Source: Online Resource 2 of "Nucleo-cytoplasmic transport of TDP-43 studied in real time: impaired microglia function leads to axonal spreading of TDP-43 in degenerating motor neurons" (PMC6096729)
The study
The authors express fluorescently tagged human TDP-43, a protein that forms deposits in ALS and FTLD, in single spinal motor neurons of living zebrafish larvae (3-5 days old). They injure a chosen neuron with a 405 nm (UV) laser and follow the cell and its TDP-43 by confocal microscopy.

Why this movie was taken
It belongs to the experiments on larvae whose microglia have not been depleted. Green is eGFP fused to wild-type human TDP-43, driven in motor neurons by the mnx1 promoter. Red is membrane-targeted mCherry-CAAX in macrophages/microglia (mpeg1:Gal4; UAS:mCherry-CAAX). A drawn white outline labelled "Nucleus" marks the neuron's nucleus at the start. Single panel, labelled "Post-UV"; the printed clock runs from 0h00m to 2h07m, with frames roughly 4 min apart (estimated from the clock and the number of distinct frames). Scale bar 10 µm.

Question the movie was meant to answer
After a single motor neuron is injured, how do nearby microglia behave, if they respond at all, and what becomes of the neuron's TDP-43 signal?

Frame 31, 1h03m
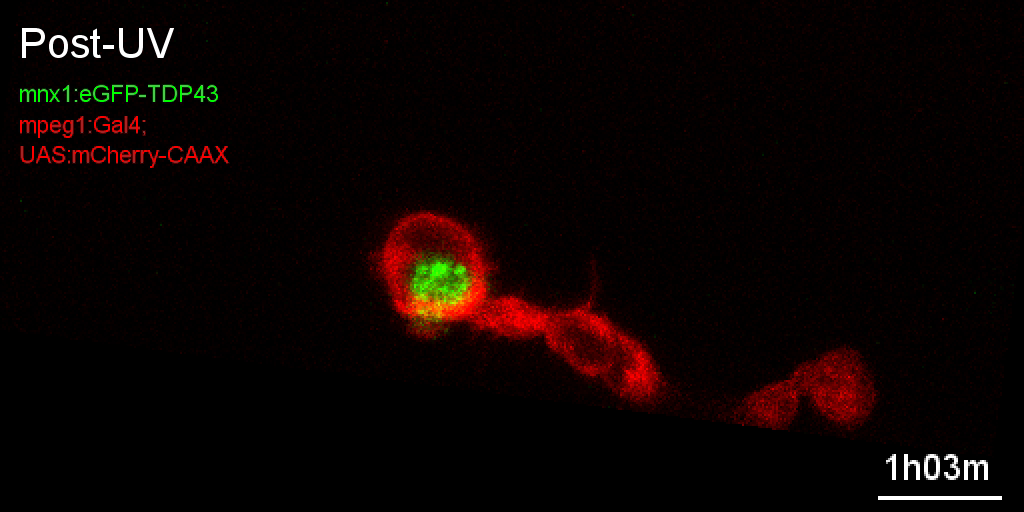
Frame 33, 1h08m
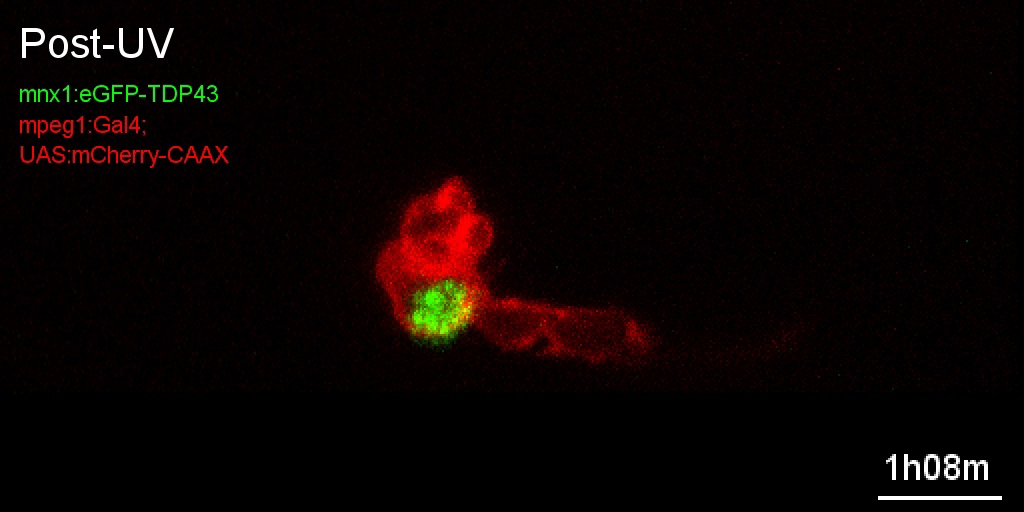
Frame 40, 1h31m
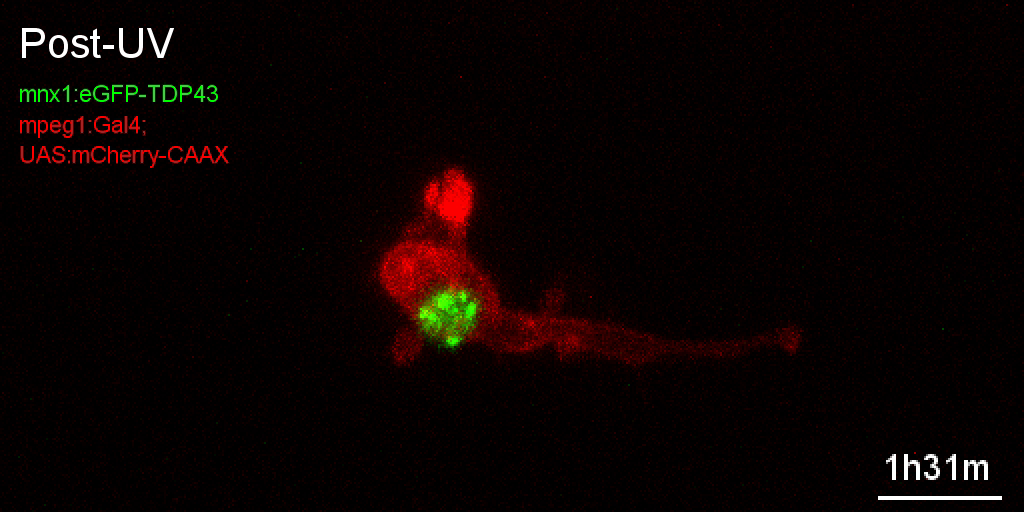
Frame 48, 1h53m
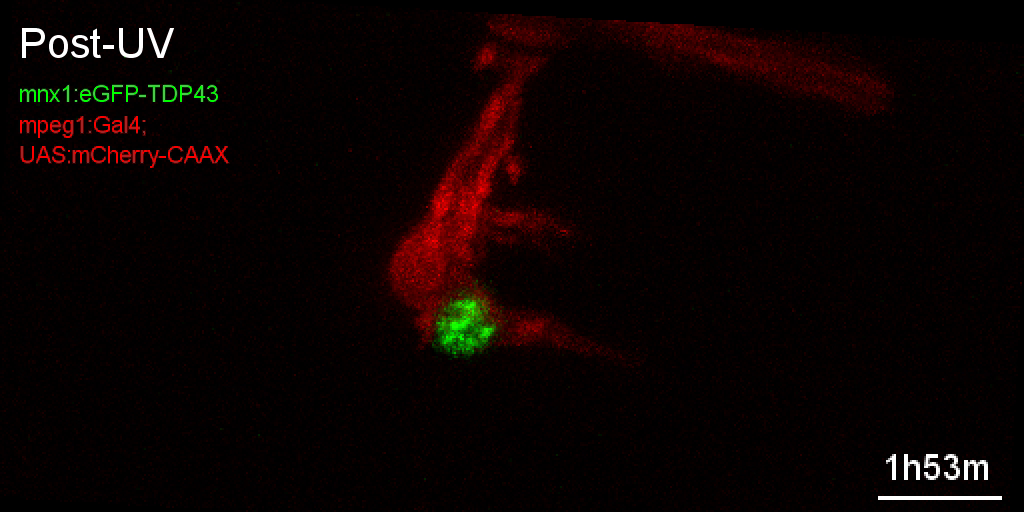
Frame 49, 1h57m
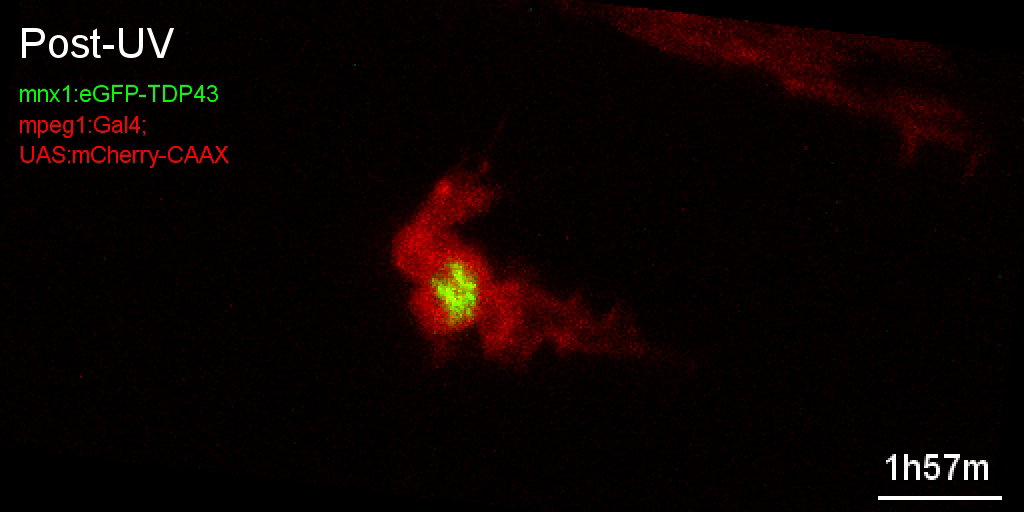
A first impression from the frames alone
Two-step engulfment: an early cup loosens for much of an hour before a second, fuller closure. Seen: a ring-like cup forms by 1h03m, membrane covers most of the nucleus at 1h16m-1h24m, then leaves its lower edge bare from about 1h28m to 1h53m. At 1h57m membrane again surrounds and overlaps it. During the loose phase the nucleus keeps its bright puncta and no clear eGFP enters the microglial cell. Inference: the first cup may have stalled because the nucleus was still anchored in an incompletely dead cell, or because the unlabelled soma was eaten first and the nucleus left as a second meal. The delay could mark a checkpoint between holding and swallowing.

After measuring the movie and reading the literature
Immune cell loosens its grip before swallowing nucleus
In one film of one cell, a fish immune cell wraps around an injured nerve cell's nucleus, draws its membrane off much of the lower side for about 20 minutes while staying in contact, then covers it again, and the nucleus's glow is gone within about 4 minutes.

What could not be tested comes first. No z-stack, soma channel or death marker is available, so I cannot say whether the first wrap ever sealed or why it loosened. Re-closure is seen in one cell, and in the only other microglial movie it does not occur.

The microglial cell reaches the injured motor neuron just before 1h03 and surrounds the TDP-43-filled nucleus. I measured how much of the nuclear edge carries microglial membrane, judged against that cell's own brightness in the same frame so that bleaching cancels. Cover is complete at 1h03, slips slightly at 1h08-1h12, is complete at 1h16-1h24, falls to 64-81% between 1h35 and 1h53, and is complete again at 1h57. Red over the lower half of the nucleus falls about sevenfold, then rises about ninefold in one interval. Three thresholds agree and frames before wrapping score zero. The observation is real, but the clear loose phase lasts about 20 minutes, not most of an hour, and cover fluctuates rather than taking two clean steps. A thin process still crosses the lower pole in some of these frames.

The nucleus keeps its puncta but is not static. Its summed eGFP falls 32% from 1h03 to 1h53, and the faster loss begins at about 0h44, before wrapping, so it cannot be blamed on the first wrap alone. The sum is unchanged between 1h53 and 1h57, and the nucleus is undetectable by 2h00. Uptake at 1h57 is inference. The lack of eGFP in the microglial cell is weak evidence, because green is just as low after real uptake.

The panels look like projections (inference): overlying membrane could fake a closed cup but not a bare edge. The opening is therefore firmer than the closures. In Online Resource 3 another microglial cell also reaches full projected cover, drops to about 50-69% over the next two hours, and leaves. Loosening is thus seen in 2 of 2 movies, and loosening followed by swallowing in 1 of 2.

The best explanation is an unstable cup that is re-formed. Zebrafish brain microglia abort about 40% of their cups, some released after a time. Anchoring, soma first and a checkpoint are all untested.

The paper reports engulfment and rapid loss of fluorescence; Fig. 3 jumps from 1h20 to 1h57, and Fig. 8 draws one step. Earlier work from the laboratory gives 27 minutes to engulf. I found no open paper on re-closure by the same cell on the same target; Mazaheri 2014 was not read. A single new case of known cup behaviour, of modest interest.

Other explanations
1. No cup at first: the cell body slid in front of or behind the nucleus and moved off (about 20%). For: projection only; body and arms shift all the time. Against: at 1h16-1h20 red forms a rim round a darker lumen where the nucleus sits. 
2. Focus, z-range or bleaching artefact (about 7%). For: drift and registration; projected eGFP and nuclear area also fall, as they would if part of the nucleus left the stack. Against: sharp puncta, steady in-frame red reference, full recovery in one interval. 
Causes of the stall, all untested and not exclusive: 
3. Nucleus anchored in a not fully dead cell (about 15%). For: puncta persist. Against or neutral: shrinkage and eGFP loss speed up from 0h44, before wrapping, which suggests the neuron was already failing. 
4. Unlabelled soma eaten first (about 10%). For: ring at 1h03 larger than the nucleus, red-rimmed compartments at 1h08. Against: these could be the microglial nucleus or vacuoles; no soma channel. 
5. A checkpoint between holding and swallowing (about 5%): no evidence.

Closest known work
Nearest: PMC9674339 (opened, passages): zebrafish brain microglia, about 60% of cups close, about 40% abort, including cups released after some time. Same: unstable cups on dying neurons. Left as new: one example, in spinal cord after laser injury, of the same cell re-covering the same target after loosening; the passages read do not mention this. It cites Mazaheri 2014 for aborted attempts (not opened). 
PMC4553390 (opened, passages): same laboratory and laser method, mean 27.3 min to engulf, phagosome-like cups; no reopening in the passages read. 
PMC11601909 (opened, passages): prion disease, lasting partial envelopment of neurons by microglial bodies, few reaching full engulfment; no time-lapse sequence in the passages read. 
PMC7262594 (abstract opening only): two engulfment modes in Drosophila macrophages.

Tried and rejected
Bleaching (rejected by in-frame reference). Threshold dependence (none). Duplicate frames not counted. Fixed grey-level cover (a check and, for Online Resource 3) was too lenient and was replaced by the relative threshold. Body-to-nucleus distance was erratic and not used. Lowest-membrane position was confounded by thin processes; reported as evidence against smooth withdrawal. eGFP leak test is insensitive after quenching. Searches for re-engulfment of the same corpse and for BAI1/TIM-4 work gave no direct match.

